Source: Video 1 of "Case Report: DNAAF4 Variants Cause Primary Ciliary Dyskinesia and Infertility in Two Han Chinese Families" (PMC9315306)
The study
The authors examine two people with a clinical diagnosis of primary ciliary dyskinesia from two Han Chinese families, using exome sequencing, microscopy of nasal cilia and, in the man, of sperm. Proband 1 (man, 19) is homozygous for DNAAF4 c.988C>T; proband 2 (woman, 37) is homozygous for DNAAF4 c.733C>T. DNAAF4 takes part in preassembly of dynein, the motor protein of cilia and flagella.

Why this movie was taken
To examine respiratory cilia directly. Nasal brush biopsy strips in Medium 199 were filmed at room temperature with a 40x objective at 500 frames per second. Single greyscale panel, with no fluorescent marker, label, clock or scale bar. The ciliated edge arches across the upper part of the frame. The file has no descriptive caption: whether the sample is from proband 1, proband 2 or the normal control is not certain.

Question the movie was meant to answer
Do the cilia along this edge move, and if so, where and in what way?

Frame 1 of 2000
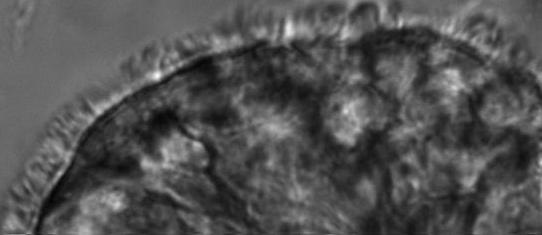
This is a strip of nasal airway epithelium whose multiciliated cells present their apical surfaces outward, each normally carrying a couple of hundred motile cilia. The sharp dark rim, seen by refractive contrast, is probably the apical border with its rows of basal bodies. Beneath it the cell bodies overlap too thickly to separate confidently, and the pale rounded areas could be nuclei or vacuoles.

In a healthy cilium, ATP-driven outer and inner dynein arms slide neighbouring microtubule doublets, and the axoneme's linkages convert that sliding into bending. Coordinated strokes then move mucus. DNAAF4 acts earlier, in the cytoplasm, helping fold and assemble dynein complexes before they enter the cilium. Its loss in other work leaves cilia that are built but lack dynein arms, so they stand still or barely move. The movie therefore tests motor function rather than whether cilia form.

They have formed here: a nearly continuous fringe follows the rim, with fairly upright, parallel shafts down the left flank and more curved or clumped tufts near the crown and right shoulder. Those curves could be bends in a beat, static bending, or overlapping, tangled cilia. One instant cannot distinguish them, so motility, and which person this sample came from, remain open.

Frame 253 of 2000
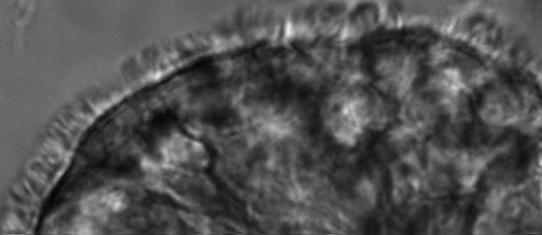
Most cilia along this edge make no effective stroke, yet they are not all still. On the left shoulder a tuft sways sideways by roughly a tenth of a cilium's length and starts back, while the bright streak rising from its bases shortens and partly returns. Left of the crown, a group of shafts flickers through about two cycles, and the paired bright shafts beside it go through three to four. The apical border and equally contrasty cytoplasm stay steadier, so a focus change of the whole strip would not explain this. The faster flicker is probably weak dynein-driven bending; the slow sway could also be passive.

The left-flank shafts keep their tilt and the looped tufts keep their curves. The interval spans about 0.13 to 0.5 s, and the longer figure is likelier, because the paper's beating sample would otherwise run at 23 or more strokes per second. Healthy nasal cilia average about 12 per second at 22 to 24 °C (PMC8305583), so full strokes should have shown.

Such feeble motion fits severely reduced dynein arms, as in DNAAF4 loss, without excluding injury or poor energy supply.

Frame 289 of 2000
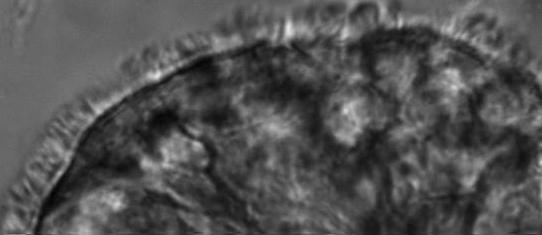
The cilia make no stroke anywhere along the edge, but the small movements continue. The paired bright shafts left of the crown swing one way and begin to return, and the group next to them also shifts slightly and turns back. On the left shoulder the tuft creeps steadily along its slow path, while the streak and bright spot at its bases hardly change. The left-flank shafts keep their tilt and the looped tufts keep their outlines.

At about 0.02 to 0.07 s, probably the longer, the interval is shorter than one healthy beat at room temperature. It could still catch part of a fast power stroke, and healthy neighbours would be at different phases, so some should be sweeping. Here a few shafts barely bend and the rest hold their posture, as expected of axonemes with very little dynein-driven sliding. Missing dynein arms remain one explanation; general energy shortage would more simply stop every tuft.

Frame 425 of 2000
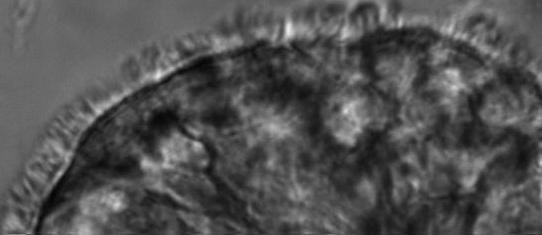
The left-shoulder tuft completes its slow sway toward one side and turns back, so the movement does reverse. The streak above the bright spot at its bases stands out while the tuft is near that extreme, then thins by the end of the interval as the tuft moves away. The apical border under it stays put, so a shift of the whole strip is unlikely.

Left of the crown, the shafts flicker through a little more than one cycle, and the paired bright shafts beside them through about two. Neighbouring groups that keep different rhythms are hard to explain by one shared push on passive shafts; weak local dynein activity is probable. In other work, some airway cilia with dynein-preassembly defects keep outer arms in their proximal part (PMC7909641), which could allow a feeble bend.

The looped tuft at the crown changes contrast without swinging, and the left-flank cilia keep their tilt for about 0.07 to 0.27 s. Nothing here would move mucus.

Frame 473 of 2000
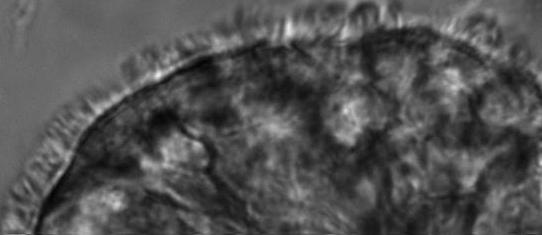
The left-shoulder tuft moves on toward the other side of its slow sway, and the streak above the bright spot at its bases shrinks almost to nothing. Last interval's change is therefore followed by a return, as in a small back-and-forth movement, although no effective stroke or recovery stroke appears. The apical border beneath stays fixed.

The paired bright shafts left of the crown swing one way and back again, and the group beside them begins a swing too. Their timing differs from that of the shoulder, which points to separate small drivers in separate tufts. The tilted left-flank shafts and looped tufts at the crown and right shoulder hold their positions.

The interval covers just 0.02 to 0.10 s. Even so, normally beating neighbours would be caught at different phases of a large stroke, and none is. Most axonemes are probably producing too little sliding to bend visibly, as expected when dynein arms are largely missing.

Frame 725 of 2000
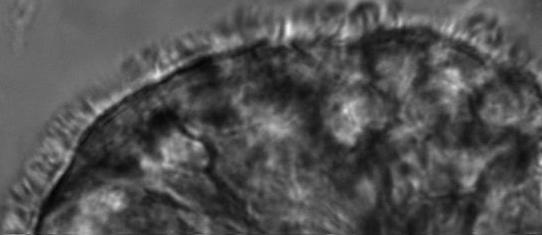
The left-shoulder tuft sways from one side to the other and halfway back, by about a tenth of a cilium's length. The streak above its bases stands out as the tuft reaches the far side, then fades, while the apical border stays fixed. One there-and-back sway takes roughly two thirds of a second if the file keeps its 500-per-second timing.

The shafts left of the crown swing strongly for this sample, through a little over two cycles, and the paired bright shafts beside them make three to four. That is about 4 and 7 cycles per second, steady enough to look like weak motor-driven oscillation rather than random jostling. The left-flank shafts keep their tilt and the loops at the crown and right shoulder keep their curves, although contrast inside the crown loop slowly shifts.

Over 0.13 to 0.5 s healthy cilia would have made full strokes. These bends are too small and too local to propel mucus. They suggest some dynein still works in a few tufts, and that those cells still have ATP.

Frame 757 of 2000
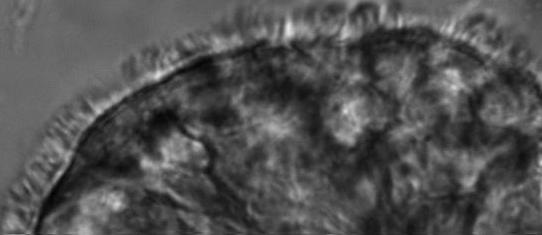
The left-shoulder tuft continues away from its last extreme, and the bright spot at its bases dims slightly while the thin streak above it persists. The shafts left of the crown make part of a return swing, and the paired bright shafts beside them swing across. None of these movements becomes a stroke. The left-flank shafts keep their tilt and the loops at the crown and right shoulder keep their curves.

At 0.02 to 0.06 s, this interval is shorter than a typical room-temperature beat, so it adds little evidence on its own. The small changes run smoothly in one direction from moment to moment, as real displacement does and random flicker does not. The axonemes here probably generate only slight sliding in a few tufts and almost none elsewhere, which fits a severe lack of dynein arms.

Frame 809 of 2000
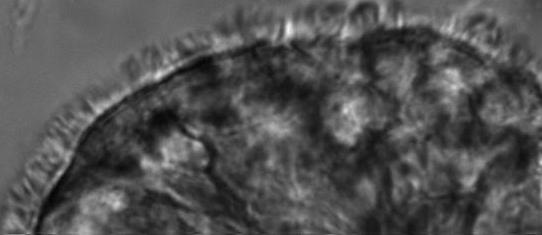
The left-shoulder tuft reaches the far side of its slow sway, and as it does so the streak above its bases fades away and the bright spot dims. The cytoplasm just under the apical border barely changes by comparison, so the fading belongs to the cilia and is not general flicker. The tuft stays rooted over the same point and no large stroke follows.

The paired bright shafts left of the crown swing across and begin to return, and the group beside them does the same at its own slower pace. Shafts on the left flank keep their tilt, and the loops at the crown and right shoulder keep their outlines.

The interval is only about 0.03 to 0.10 s, shorter than or near one healthy beat. It shows again that a few tufts bend a little while the rest stand still, probably because very few axonemes keep working dynein.

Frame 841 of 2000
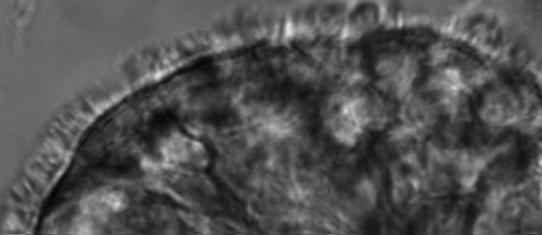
The cilia make no stroke, but the clearest small movement now is in the shafts just left of the crown. The paired bright shafts swing to one side and start back, while the group next to them swings across. On the left shoulder the tuft pauses at the end of its slow sway and begins to turn, and the bright spot at its bases recovers some of its brightness.

The cytoplasm below the crown, with granules and pale rounded areas, stays steadier than these shafts, so their flicker is not a general optical effect. The left-flank shafts keep their tilt and the loops at the crown and right shoulder keep their curves.

The interval is only about 0.02 to 0.06 s. Bending this slight would need little microtubule sliding, far less than a normal stroke, and would be compatible with a small remnant of dynein. Passive sway is harder to square with two neighbouring groups moving at different rates.

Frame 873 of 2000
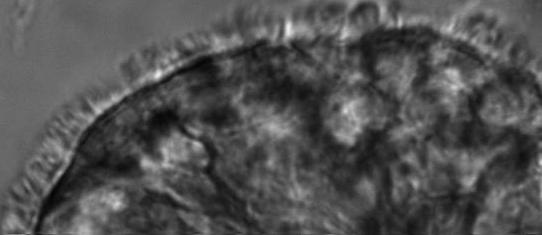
The left-shoulder tuft has turned and is moving back along its slow sway, and the bright spot at its bases brightens with a hint of the streak returning above it. Left of the crown, the paired bright shafts and the group beside them both swing back. These shifts are small and smooth, the tufts stay over the same points of the apical border, and no tip makes a stroke. The left-flank shafts keep their tilt and the loops at the crown and right shoulder keep their curves.

This interval is only about 0.02 to 0.06 s, but the movie has now covered roughly 0.4 to 1.7 s, and the longer figure is likelier. Healthy nasal cilia would have made many full strokes by now. Most axonemes are therefore held near a resting shape, and the few that move do so with very little force. A severe lack of dynein arms would explain both; injury could also weaken a beat.

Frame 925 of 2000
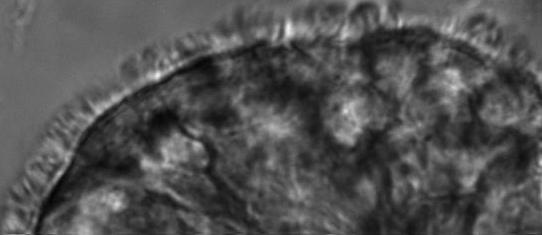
The left-shoulder tuft keeps moving back, crossing the middle of its slow sway, and by the end a thin streak again rises above the bright spot at its bases. The paired bright shafts left of the crown swing out and return, while the group beside them moves less than before. The cytoplasm under the apical border changes much less than these cilia. The left-flank shafts keep their tilt and the loops at the crown and right shoulder keep their curves.

The interval is only about 0.03 to 0.10 s. It still bears on the cause. Axonemes are known to be stiff enough that thermal motion barely bends them, and with ATP gone the dyneins present would lock neighbouring doublets in rigor. If the rhythmic flicker is driven by dynein, those cells still have ATP, and the weakness of the bending would point to too few motors instead of too little fuel. Whether the slow shoulder sway is driven in the same way is less certain.

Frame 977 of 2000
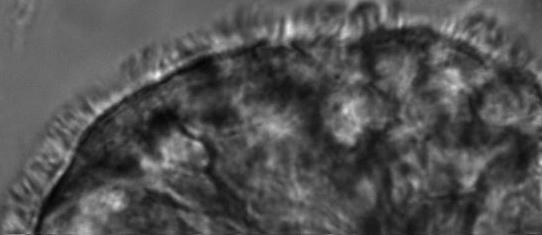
The left-shoulder tuft nears one end of its slow sway. It begins as a blurred, rounded clump and later shows separate, finer strands, as the streak above its bases lengthens and then shortens a little. Its base stays put. The cytoplasm and apical border nearby do not sharpen to match, so overlapping shafts shifting their positions explain this better than a focus change.

Left of the crown, the paired bright shafts swing across and start back, and the group beside them swings out and returns. Along the left flank the shafts keep the same spacing and tilt, and the short dark shaft near the upper end of that flank stays over the same point.

At about 0.03 to 0.10 s, the interval shows small displacements without a power stroke. A little residual dynein in these tufts is a likely driver, though the slow shoulder movement could be partly passive.

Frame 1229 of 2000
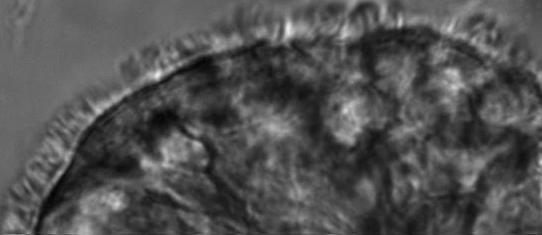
The left-shoulder tuft makes one more slow sway, out and most of the way back, over about 0.13 to 0.5 s. The streak at its bases stands out at the start, fades while the tuft is on the far side, and returns as it comes back. The paired bright shafts left of the crown still make three to four cycles, but the group beside them now swings less than earlier. The left-flank shafts keep their tilt and the loops at the crown and right shoulder keep their curves.

Faint material in the medium beyond the left shoulder rocks very slightly in step with the tuft but does not drift away. The tuft may be nudging the fluid, or fluid moving for another reason may be rocking both, so the slow sway need not be driven by dynein. The faster, local flicker is better evidence for it. If the material floats freely, there is no appreciable net flow, so whatever these cilia do, they do not transport.

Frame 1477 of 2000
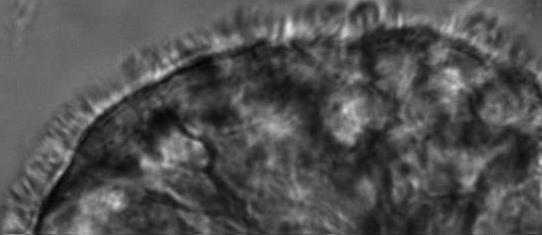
The left-shoulder tuft sways to one side, where the spot and streak at its bases are brightest, and then over to the other, where both dim strongly. This takes most of the 0.13 to 0.5 s. The paired bright shafts left of the crown keep up their small quick flicker, while the group next to them has nearly stopped. The left-flank shafts keep their tilt and the loops at the crown and right shoulder keep their curves.

No effective stroke appears anywhere along the visible edge, probably many cells. An inherited failure of dynein preassembly should affect every multiciliated cell, whereas local injury would more often leave patches of vigorous beating. A weak remnant that differs from tuft to tuft is compatible with such a failure: in other patients with preassembly defects, airway cilia were mostly immotile and one showed minimal residual movement (PMC7909641). The fringe and apical border stay intact, without obvious blebbing, which argues modestly against gross damage.

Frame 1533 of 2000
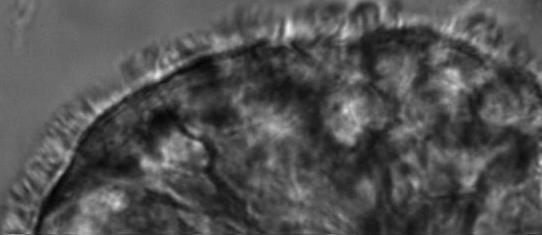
The left-shoulder tuft turns and starts back from the far side of its slow sway. As it does so, the bright spot at its bases recovers and the streak above it, almost absent at first, stands out again. The tuft stays rooted over the same point of the apical border and makes no power stroke. The paired bright shafts left of the crown swing across and begin to return. The left-flank shafts keep their tilt and the loops at the crown and right shoulder keep their curves.

The interval lasts only about 0.03 to 0.11 s. In other work, central-pair defects commonly leave stiff or rotating strokes of substantial size, whereas losing both outer and inner dynein arms usually leaves cilia immobile. If the cause here is genetic, near-stillness with a trace of local flicker fits a preassembly failure affecting both arm types better, perhaps with a few arms left.

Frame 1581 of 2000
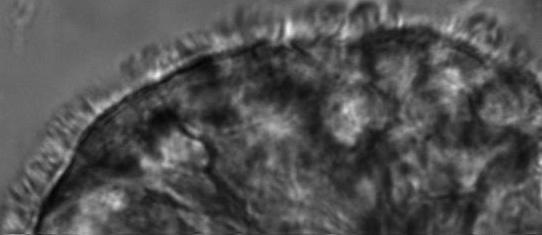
The left-shoulder tuft continues its slow return, and the bright spot at its bases broadens and dims briefly before brightening again with a short streak above it. Left of the crown, the paired bright shafts swing out and back. Elsewhere the left-flank shafts keep their tilt and the loops at the crown and right shoulder keep their curves.

The cells beneath are steadier: the apical border and the granules and pale areas under it hold their positions. In other preparations, strips with vigorously beating cilia are often rocked or turned by the reaction to their own strokes. This strip shows no such recoil, which agrees with cilia producing little force, although it could be stuck to the glass. A steady border also means the tufts above it are moving on their own bases and are not being carried by the tissue. The interval lasts just 0.02 to 0.10 s and does not separate scarce dynein arms from injury.

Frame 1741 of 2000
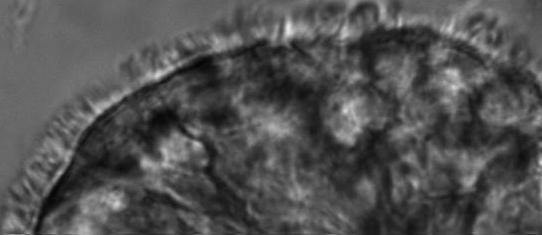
The left-shoulder tuft moves to one end of its slow sway, lingers there, and then swings back past the middle. The streak above its bases persists while the tuft is at that end, and it vanishes and the spot dims as the tuft leaves. The apical border stays fixed. This is the same small there-and-back path as before, so neither random noise nor a change of focus explains it.

The paired bright shafts left of the crown make about two cycles, and the group beside them moves only weakly. The left-flank shafts keep their tilt and the loops at the crown and right shoulder keep their curves, across about 0.08 to 0.32 s, which could include several healthy beats at the longer timing.

Swaying fluid could still account for the slow shoulder movement, but probably not for the quicker flicker of one pair of shafts. Movements so small and so poorly shared between tufts would not carry mucus.

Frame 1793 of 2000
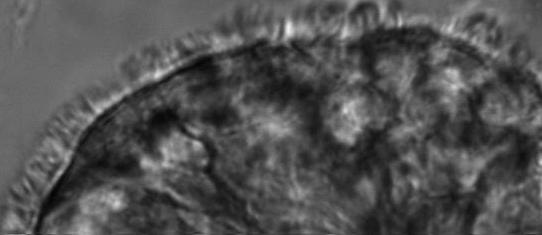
The left-shoulder tuft rests at the far side of its slow sway for the whole interval, and the streak above its bases, nearly absent at first, recovers partly. The paired bright shafts left of the crown swing one way and back. No stroke appears, the left-flank shafts keep their tilt, and the loops at the crown and right shoulder keep their curves.

The granules and pale areas beneath the apical border also stay put, but this says little about whether the cells have ATP. Motor-driven cargo typically moves about a micrometre per second, so over 0.03 to 0.10 s it would shift by roughly 0.1 micrometre or less, too little to see here. The continuing rhythm in the paired shafts is a better hint that ATP is present, since depleted axonemes would not be expected to oscillate. If so, scarce dynein arms explain the near-stillness better than lost fuel.

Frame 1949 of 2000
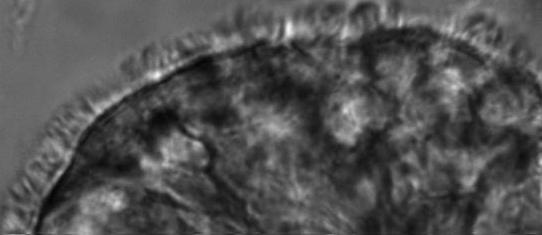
The left-shoulder tuft crosses from one side of its slow sway to the other. The streak above its bases lengthens midway, weakens, and gives way to a bright spot. The paired bright shafts left of the crown make about two more quick cycles at their usual pace. The left-flank shafts keep their tilt and the loops at the crown and right shoulder keep their curves.

With about 1 to 3.9 s of the movie now covered, and the longer figure likelier, healthy nasal cilia at room temperature would have beaten many times. The lack of any effective stroke makes a healthy control sample unlikely, but does not show which proband it came from. The cells have built cilia that probably carry few working motors, as expected if DNAAF4 loss impairs preassembly of dynein arms; the small rhythmic movements suggest that some force remains in a few tufts. Injury is still possible. Electron microscopy or staining for arm proteins could show whether arms are missing or only reduced.

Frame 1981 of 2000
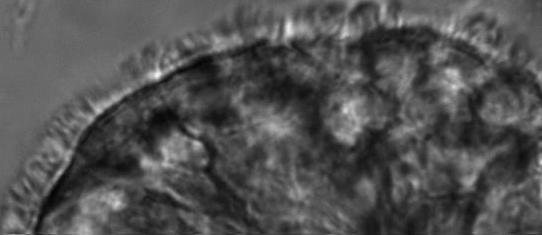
The left-shoulder tuft reaches one end of its slow sway and begins to turn, and the bright spot at its bases brightens while a thin streak extends above it. The paired bright shafts left of the crown swing across and start back. The left-flank shafts keep their tilt and the loops at the crown and right shoulder keep their curves.

In a beating cilium, the bend forms near the base and travels toward the tip as dynein activity switches between doublets. The movement here is far too small for such a travelling bend to be followed, so it cannot be said whether these axonemes propagate one. At about 0.02 to 0.06 s the interval adds little by itself. It agrees with weak sliding in a few tufts and almost none elsewhere, which fits a severe but perhaps incomplete lack of dynein arms.

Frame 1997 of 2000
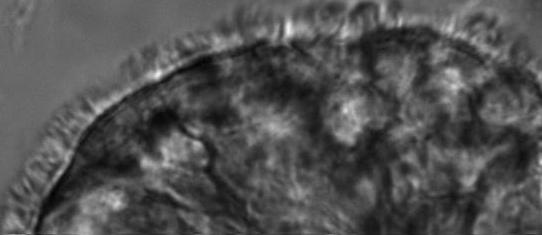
The left-shoulder tuft starts back from the end of its slow sway, with the bright spot at its bases dimming a little below a persisting thin streak. The paired bright shafts left of the crown swing on slightly. The left-flank shafts keep their tilt and the loops at the crown and right shoulder keep their curves. At about 0.01 to 0.03 s, the interval is only a fraction of a healthy beat.

Across the whole movie, no part of this edge makes an effective stroke, but a few tufts move: the left shoulder sways slowly, about 1.5 times per second on the likelier timing, and shafts left of the crown flicker at about 4 to 7 per second. These multiciliated cells have built cilia that probably generate very little sliding, as expected if few dynein arms were preassembled, although injury remains possible. In the airway, cilia this weak could not carry mucus, so clearance would depend largely on coughing, as is known in primary ciliary dyskinesia.

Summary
Multiciliated cells of the nasal epithelium line this edge, each bearing many cilia. In healthy cilia, dynein arms use ATP to slide microtubule doublets, and the axoneme turns that sliding into strokes that move mucus. DNAAF4 helps assemble these motors in the cytoplasm before they enter the cilium.

The cells here have built a nearly continuous ciliary fringe, but no cilium makes a full stroke from frame 1 to frame 1997. That is probably about 4 s: on the shorter 1 s timing, the beating sample filmed for the same paper would run at 23 to 70 strokes per second instead of about 6 to 17. Healthy nasal cilia average about 12 per second at 22 to 24 °C (PMC8305583).

The fringe is not wholly still. A tuft on the left shoulder sways back and forth by about a tenth of a cilium's length, about 1.5 times per second, and flickers more finely at about 7. Left of the crown, one group of shafts flickers at about 4.4 per second, most strongly before frame 900, and the paired bright shafts beside it at 7 throughout. The right shoulder quivers faintly. The left flank keeps its tilt and the apical border stays fixed.

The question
The cilia make no effective stroke anywhere, and most of the edge is nearly still. The movie answers this clearly: frames 1, 725, 925, 1581 and 1997 show the same postures on the left flank, crown and right shoulder.

Small residual movement is present in a few tufts. It is far larger than the variation in cytoplasm of similar contrast, and neighbouring groups keep different rhythms, so flicker and focus vibration do not explain it. The faster rhythms are probably weak dynein-driven bending. The slow shoulder sway may be partly passive, because faint material in the medium and part of the right shoulder move at the same pace. The paper's other still strip, examined in the same way, shows no such rhythm.

Near-stillness with a trace of movement fits a severe, perhaps incomplete, loss of dynein arms, but does not prove it. If the rhythm is motor-driven, ATP is not wholly lost; injury is not excluded. The movie cannot identify the proband.

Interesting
1. Adjacent shafts left of the crown flicker at 4.4 and 7 per second (for example frames 473 to 725). A few axonemes may retain some dynein. In other work a person with a truncating DNAAF4 variant had immotile airway cilia, while another preassembly defect left minimal residual movement, and some such cilia keep outer arms proximally (PMC7909641). My confidence is moderate that the movement is local and real, and lower that dynein drives it. Comparison with fixed cilia, or with the same strip after a dynein inhibitor, would test this, as would staining for DNAH5 and DNALI1.

2. The left-shoulder tuft and faint material in the medium rock together about 1.5 times per second. The tuft may stir the fluid, or moving fluid may rock the tuft. I am confident of the shared pace but not its direction. Tracer beads, in a sealed and vibration-isolated chamber, would separate these.

3. The cilia rest in different postures, fairly straight and sharing a tilt on the left flank, looped at the crown and right shoulder. Loops could reflect tangling, mucus or altered axonemal mechanics, and the shared tilt could reflect planar alignment or passive leaning. I am confident of the difference but not its cause. Washing the strip, then electron microscopy of shafts and basal feet beside a control, would help.

